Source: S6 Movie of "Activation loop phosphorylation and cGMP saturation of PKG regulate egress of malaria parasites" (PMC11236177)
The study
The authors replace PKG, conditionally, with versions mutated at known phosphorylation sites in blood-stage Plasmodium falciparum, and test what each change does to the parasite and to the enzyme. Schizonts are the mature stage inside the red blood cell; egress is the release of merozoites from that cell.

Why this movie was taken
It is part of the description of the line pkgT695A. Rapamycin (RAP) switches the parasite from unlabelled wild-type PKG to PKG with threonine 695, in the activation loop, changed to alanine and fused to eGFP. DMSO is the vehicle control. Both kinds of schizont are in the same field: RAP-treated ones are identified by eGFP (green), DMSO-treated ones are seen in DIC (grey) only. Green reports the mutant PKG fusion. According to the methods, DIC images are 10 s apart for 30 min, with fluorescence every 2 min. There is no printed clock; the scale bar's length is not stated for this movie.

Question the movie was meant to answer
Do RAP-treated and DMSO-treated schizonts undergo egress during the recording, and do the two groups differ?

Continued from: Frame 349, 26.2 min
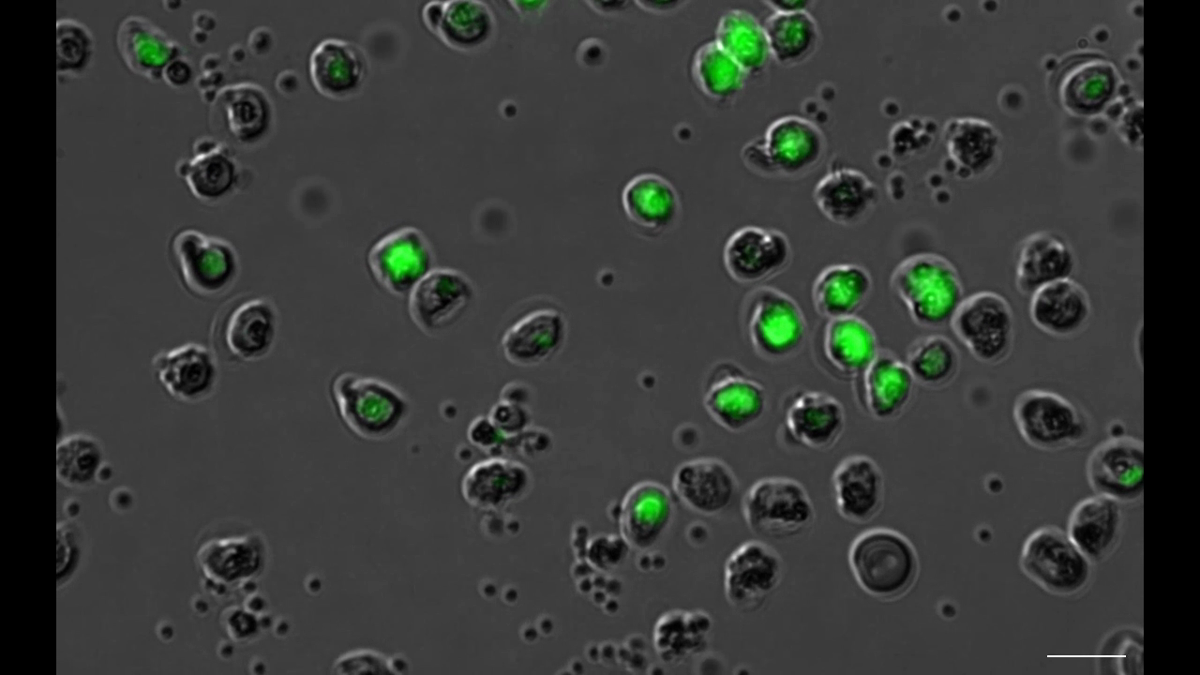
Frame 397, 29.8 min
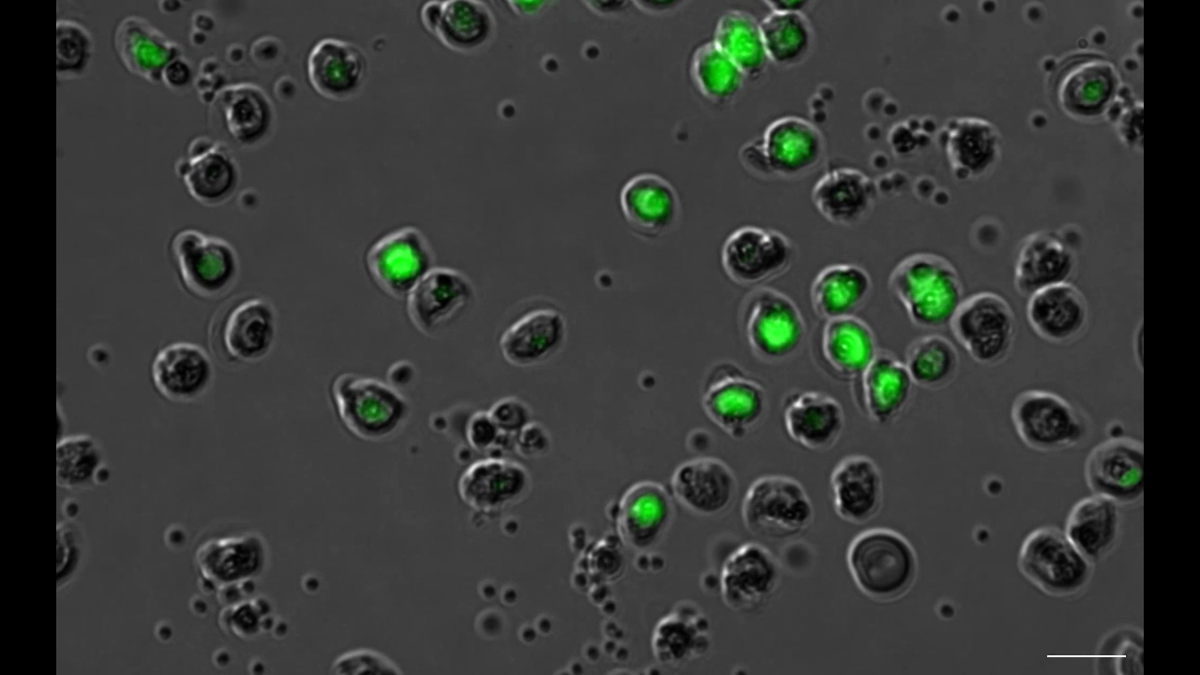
The recording closes with the two groups still different: no new schizont clearly ruptures, and every bright T695A PKG-eGFP schizont keeps its parasites and host outline. At least six presumed controls have released merozoites, and two more probably have; no bright cell has. Fluorescence is renewed at 29.8 min: bright cells keep about 0.97 to 1.2 times their starting signal, while the faint spot of the opened stacked schizont has vanished and its unruptured partner keeps one. That spot therefore goes with egress and is not held in the residual body.

One unlabelled schizont on the left, knobbly until 26.6 min, turns into a smooth, round outline by 27.8 min and stays so. Rounding of the vacuole before rupture would look like this, but so could a turn. A merozoite-sized body rests against one bright schizont, which stays whole, so the body probably drifted in.

The difference supports delayed or impaired egress with T695A, with the fusion protein plainly present. The cause is not shown. Weak activation in the cell is possible, but recombinant PKG with T695 changed to alanine kept normal cGMP-dependent activity (PMC6628679), so simple loss of catalysis cannot be assumed. Permanent arrest and late maturation cannot be separated here, since many presumed controls also remain intact.

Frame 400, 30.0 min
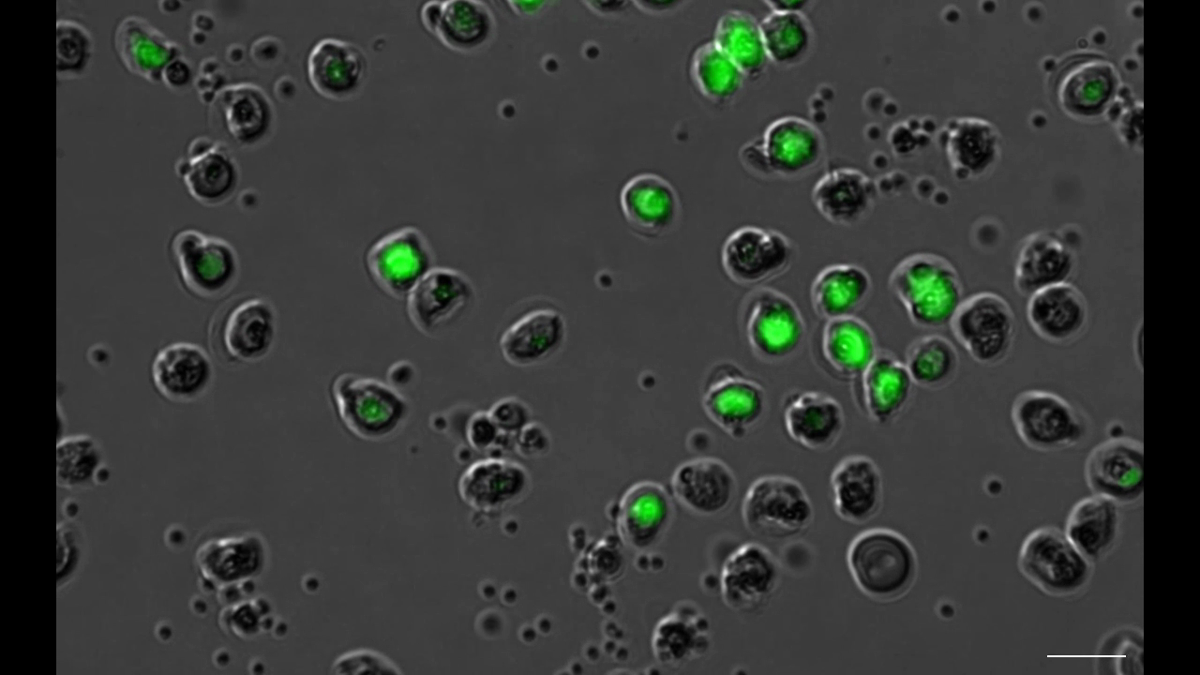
Neither group visibly changes in these last seconds. Every bright T695A PKG-eGFP schizont still holds its parasites within an intact host outline, no further presumed control ruptures, and the merozoites released earlier stay close to their remnants. The unlabelled schizont on the left that had rounded has not burst. Because rupture was abrupt when it came, a quiet interval this short says only that no cell was caught in that final step.

The answer at the end therefore stands: presumed wild-type schizonts egress one by one, and no bright mutant does. One limit is that several cells have intermediate signal, so the groups are cleanest at the extremes, and a weakly expressing mutant could be miscounted as a control. Another is number: with only about a fifth of non-bright schizonts opening, some thirteen bright cells could all stay closed by chance. The difference is consistent with mutant PKG failing to drive the steps before rupture, but these images show the missing release, not the failed step or its cause.

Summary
Mature *P. falciparum* schizonts leave the red cell by a pathway known from other work: cGMP activates PKG, calcium rises and SUB1 is discharged, then the vacuole membrane and the host membrane break in turn. DIC shows mainly that last step. Until 8.6 min no schizont in full view ruptured. Then schizonts without bright T695A PKG-eGFP, presumably DMSO controls, opened one at a time: at 8.6 min, by 14.0 min at the right margin, by 15.1 min at the upper left, at about 17 min in the packet that had drifted across the field, at 17.3 and 18.0 min, at 21.0 min at the lower margin and at 21.9 min in a stacked pair. Two of these, the margin-cut cell on the right and the drifting packet that stayed clumped, are less certain. Host rupture usually took one image step, whereas dispersal took minutes. Several cells rounded or loosened first, for under a minute to about five minutes, as expected if the vacuole breaks before the host membrane. Touching neighbours often stayed packed, so timing is probably set within each parasite. No further clear rupture followed. All thirteen or so bright schizonts kept their parasites and host outline, and their fusion signal was retained each time fluorescence was renewed (7.2, 18.5 and 29.8 min).

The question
The movie answers this partly. Presumed DMSO schizonts undergo egress: six clearly, probably eight, of about 43 non-bright schizonts. No brightly eGFP-positive RAP schizont does so. The frames at 0.0 and 7.2 min show both groups enclosed; 18.4 and 22.3 min show freed merozoites beside intact bright schizonts; 30.0 min shows the bright cells still whole. This points to impaired or delayed egress with T695A. An egress rate near one in five is ordinary for untreated schizonts in a 30 min recording (PMC11731718), so the many intact controls are no surprise. With that rate, thirteen closed bright cells would still occur by chance about one time in fourteen to ten, so this field alone does not prove a difference.

The eGFP tag is an unlikely cause: in the study's control movie, a schizont carrying tagged, unmutated PKG releases its merozoites. Loss of the protein is unlikely too, because the signal persists. Reduced enzyme activity is possible, but recombinant T695A PKG kept normal cGMP-dependent activity (PMC6628679), so the reason lies beyond what these images show. Intermediate signal blurs assignment, and permanent block, late maturation and the failed step cannot be separated. The timing is also uncertain: the file holds only about 80 distinct DIC images, 23 s apart on the labels used here but about 13 min in all if they were taken 10 s apart, so durations could be less than half those given.

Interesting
1. The faint central signal of three presumed controls was gone at the first fluorescence image after they opened, while unruptured neighbours kept theirs. The loss is clear; the source is not. It does not behave like material fixed in the residual body, and could be autofluorescence released at rupture or very low fusion expression, in which case some egressing cells were not controls. Test: image each treatment separately with the same settings and quantify eGFP per cell.

2. The drifting packet, opened by about 17 min, remains clumped at 30.0 min, unlike cells that scattered quickly. The clumping is clear; the cause is not. Merozoites may be held by incompletely broken membranes or by adhesion to the residual body. Test: label the vacuole and host membranes and follow SUB1 and SERA6 processing.

3. The upper-left schizont rounded and turned granular at 9.0 to 9.8 min and released merozoites about five minutes later; another on the left rounded by 27.8 min and had not burst at 30.0 min. Both may have passed an early egress step, though turning could contribute. No bright T695A schizont visibly did this, which would put the failure before vacuole rounding; confidence is low because DIC does not mark the vacuole. Test: add a vacuole marker, film for longer, and ask whether T695A schizonts round when calcium is raised with an ionophore.

